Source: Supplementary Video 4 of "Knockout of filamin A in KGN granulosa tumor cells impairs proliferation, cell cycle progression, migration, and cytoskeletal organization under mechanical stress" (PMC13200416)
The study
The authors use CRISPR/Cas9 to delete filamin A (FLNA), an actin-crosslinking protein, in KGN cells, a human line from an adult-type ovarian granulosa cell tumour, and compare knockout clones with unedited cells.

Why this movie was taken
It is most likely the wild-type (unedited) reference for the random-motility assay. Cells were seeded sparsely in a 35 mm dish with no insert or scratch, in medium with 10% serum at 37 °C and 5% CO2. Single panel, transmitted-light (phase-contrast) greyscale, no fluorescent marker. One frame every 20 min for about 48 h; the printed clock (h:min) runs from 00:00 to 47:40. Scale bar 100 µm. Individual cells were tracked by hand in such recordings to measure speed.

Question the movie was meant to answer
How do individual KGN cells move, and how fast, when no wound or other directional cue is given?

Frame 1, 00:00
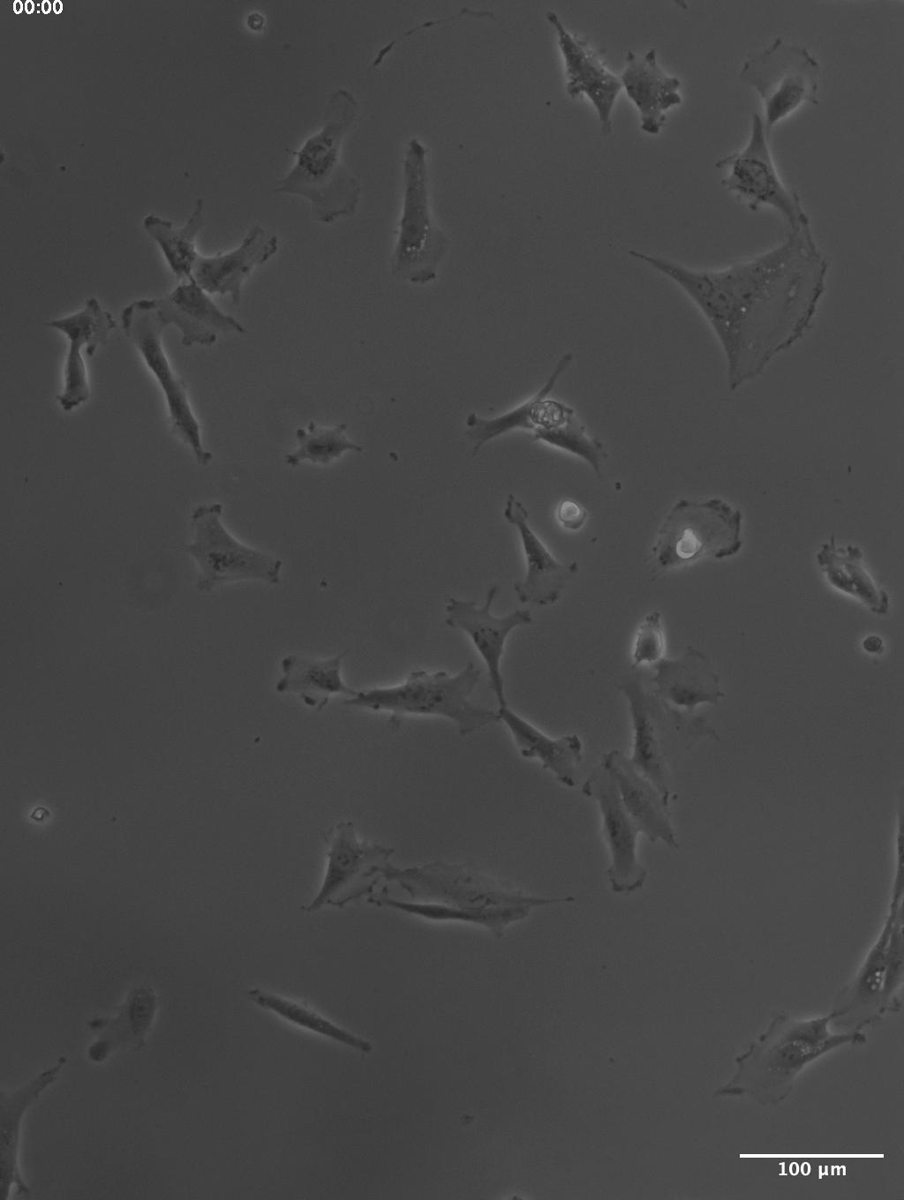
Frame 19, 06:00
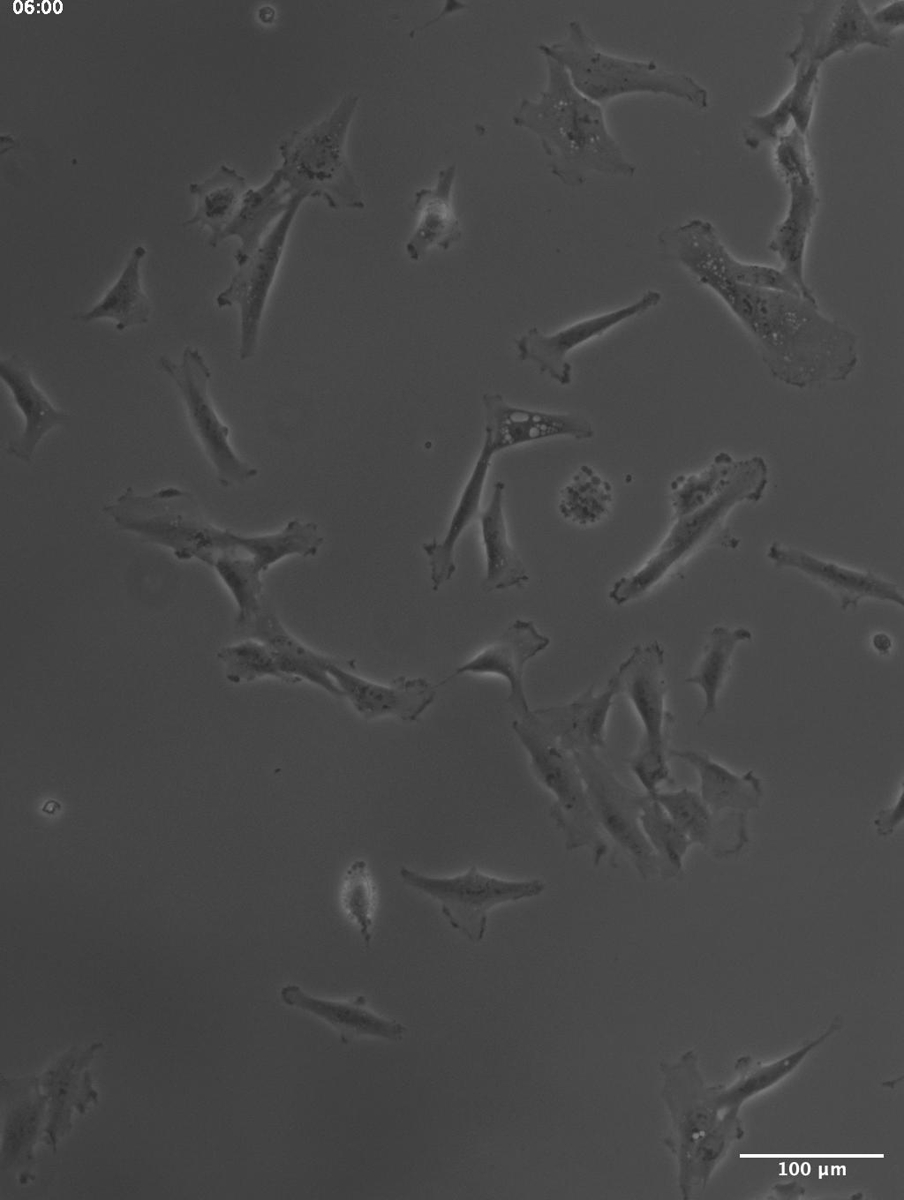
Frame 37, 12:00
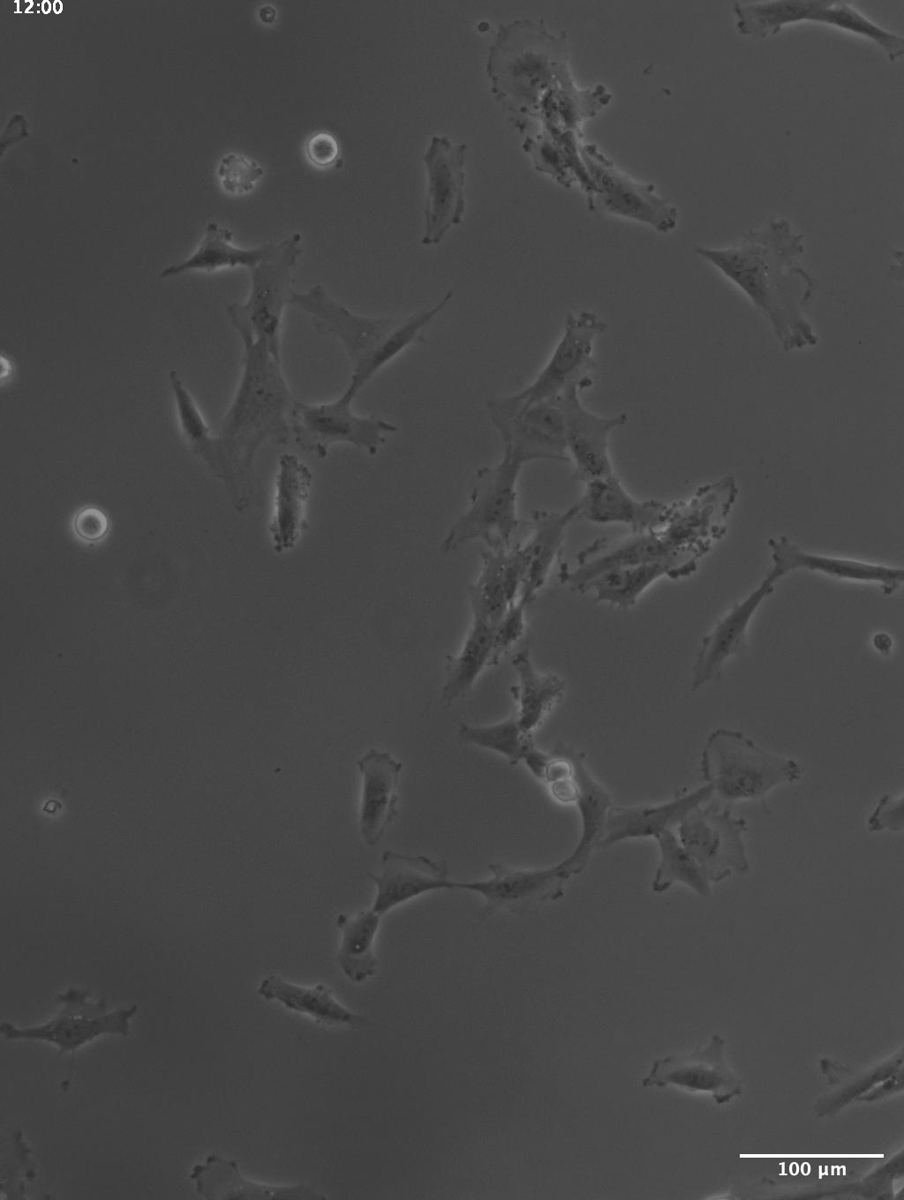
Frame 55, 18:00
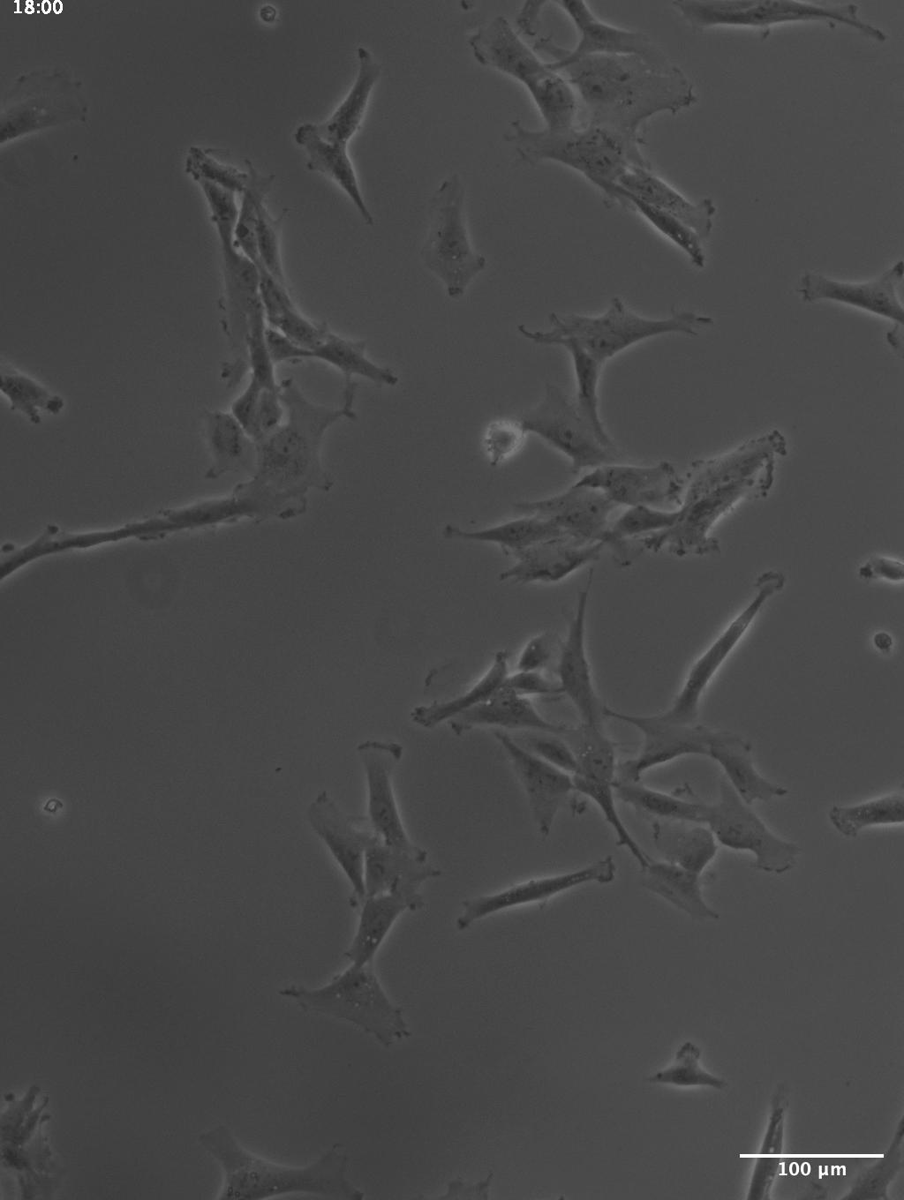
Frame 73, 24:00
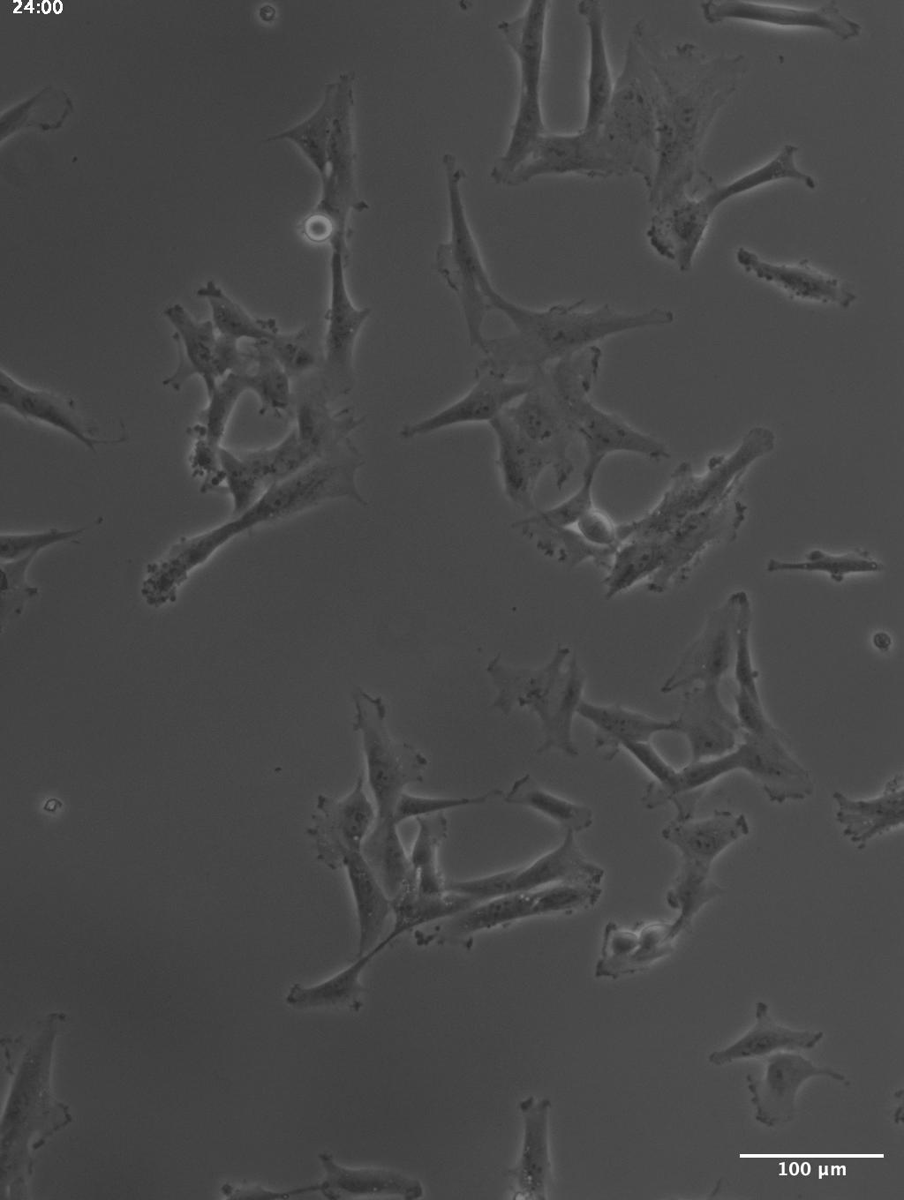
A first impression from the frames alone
A cell with a bright, multilobed body becomes a spread cell full of large clear vacuoles, which then shrink and vanish. The notes do not mention this. At 00:00-02:40 a bright, compartmented body sits on or in this cell. By 04:00-06:00 a flat, well-attached cell in the same place contains several large, smooth-edged, clear vacuoles. They are fewer at 06:40, one or two small ones remain at 08:00, and none are obvious at 09:20. The cell stays motile and joins the chain. Vacuoles appearing after a bright body and then shrinking would fit uptake and digestion of a dead neighbour (granulosa cells are known to be phagocytic). Macropinocytic swelling, an entotic vacuole or recovery of a stressed, vacuolated cell are alternatives. Which of these occurred is inference.

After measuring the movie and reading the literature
Vacuole-filled cell separates from its carrier and recovers
In one event in one movie, a round, compartment-filled body carried on or inside a tumour cell turned out to be a separate cell: it spread on the dish full of clear vacuoles and lost most of them over about five hours, while its carrier crawled away.

The decisive test, whether one cell was truly inside another, cannot be run here: there is no membrane label or depth information, and entry precedes the movie. What follows is one event.

The first reader saw a bright, lobed body on a cell and, later, a cell full of clear vacuoles in the same place, and proposed that a cell had eaten a dead neighbour. Both sights are real, but the link runs the other way: the body is the cell that becomes vacuolated.

From 00:00 to about 02:20 a round body, roughly 22 um across and already compartmented, lies within the outline of a thin carrier cell. At 01:20 the pair stands apart from its neighbours, with concentric outlines. The body then bulges from the carrier's edge, flattens at 03:40, and by 04:00 is a spread cell packed with vacuoles. By 05:00 it has a nucleus-like area and the carrier has crawled off without large vacuoles. No mitotic rounding was seen from 01:40 to 03:40. This meets the first reader's own refutation condition.

The vacuoles shrink, though not smoothly. Segmented area is about 250 um2 at 05:20, 155 at 06:40, 82 at 08:00, 36 at 09:20 and 32 at 10:20. Earlier frames read lower, mostly because vacuoles were missed, but early growth or fusion is possible. One or two remain at 09:20.

Enclosure is inferred, about 55%. For it: a sharp dark rim, carrier processes all round, and lower brightness than two rider cells (81-102 against 119-145). Against it: a free round cell is intermediate in brightness, and both riders followed also spread later, so spreading needs no prior enclosure. A stressed cell perched on its neighbour is the main rival, about 33%. Corpse digestion is unlikely, about 8%: in KO32 one corpse-like body is carried for about 22 h and never spreads.

No second example was found in five other movies, but the search failed its positive control and the scratch cultures are crowded, so frequency and any dependence on filamin A are unknown.

The source paper measures speed (Fig. 5F) and does not mention this in the text passages, Figs 4 and 5 or supplement checked. Nearest is a study of adherent A431 and MCF7 cells: inner cells become vacuolated on the way to degradation, and 4 of 13 MCF7 inner cells left their hosts. Shrinking vacuoles are reported in engulfing cells. What would be new is a single KGN cell separating already vacuolated and then recovering. The cause and content of the vacuoles are untested. Two-colour co-culture with membrane and acidity markers would decide.

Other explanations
1. Vacuolated rounded cell resting on or wedged between neighbours, never enclosed, that re-attaches and recovers: about 33%. For: 2 of 2 followed riders later spread; the dimness test is not decisive. Against: rim, concentric outlines, and brightness unlike those riders. 
2. First reader's reading, phagocytosis of a dead neighbour with digestion vacuoles in the eater: about 8%. For: engulfing cells can carry vacuoles that shrink over hours. Against: compartments are in the body from frame 1, the body spreads as a cell, and the carrier leaves without large vacuoles (it has a few small bright dots at frames 13-14). 
3. One cell dividing or fragmenting into a vacuolated and a clear part: about 4%; no mitotic rounding at frames 6-12, although 20-min gaps and the rounded unit at frame 5 leave some room. 
4. Macropinocytosis, osmotic or other stress as origin of the vacuoles: untested, compatible with the best explanation or rival 1. 
5. Imaging artefact: negligible; the structures persist over about 20 frames and neighbours are sharp.

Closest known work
PMC5624876 (opened by passages), nearest: adherent A431 and MCF7 entosis in time-lapse; inner cells accumulate cytoplasmic vacuoles at stages III-IV; 4 of 13 MCF7 inner cells exited, 9 degraded. Same: adherent tumour cells, vacuolated inner cells, live exit. Differs: epithelial lines; passages read do not describe a vacuolated inner cell exiting and clearing its vacuoles. 
PMC7563411 (opened by passages): review; inner cells can stay viable and escape. 
PMC5505699 (opened by passages): mitosis-driven entosis in adherent cells; mostly inner-cell death. 
PMC10669708 (opened by passages): vacuole of the ENGULFING cell persists 12-15 h and shrinks over another 15 h; here the vacuoles are in the cell that separated. 
Searches on granulosa/KGN cell-in-cell and vacuolisation found no match. What is left as new: if enclosed, one KGN example and the recovery of an already vacuolated cell.

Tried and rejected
First vacuole segmentations missed vacuoles or took in halos; one run returned nothing; a check used instead, with its limits stated. Automated search for similar cells failed its positive control, so its negative is not relied on. High-scoring KO32 scratch cell: a large flat cell with small persistent vesicles, not the same event. Big upper-right WT cell has small vesicles before its rider lands, so it does not support vacuoles from engulfment. Brightness as proof of enclosure: rejected as decisive because a free round cell is intermediate. Fate of the recovered cell beyond about frame 40 not established.

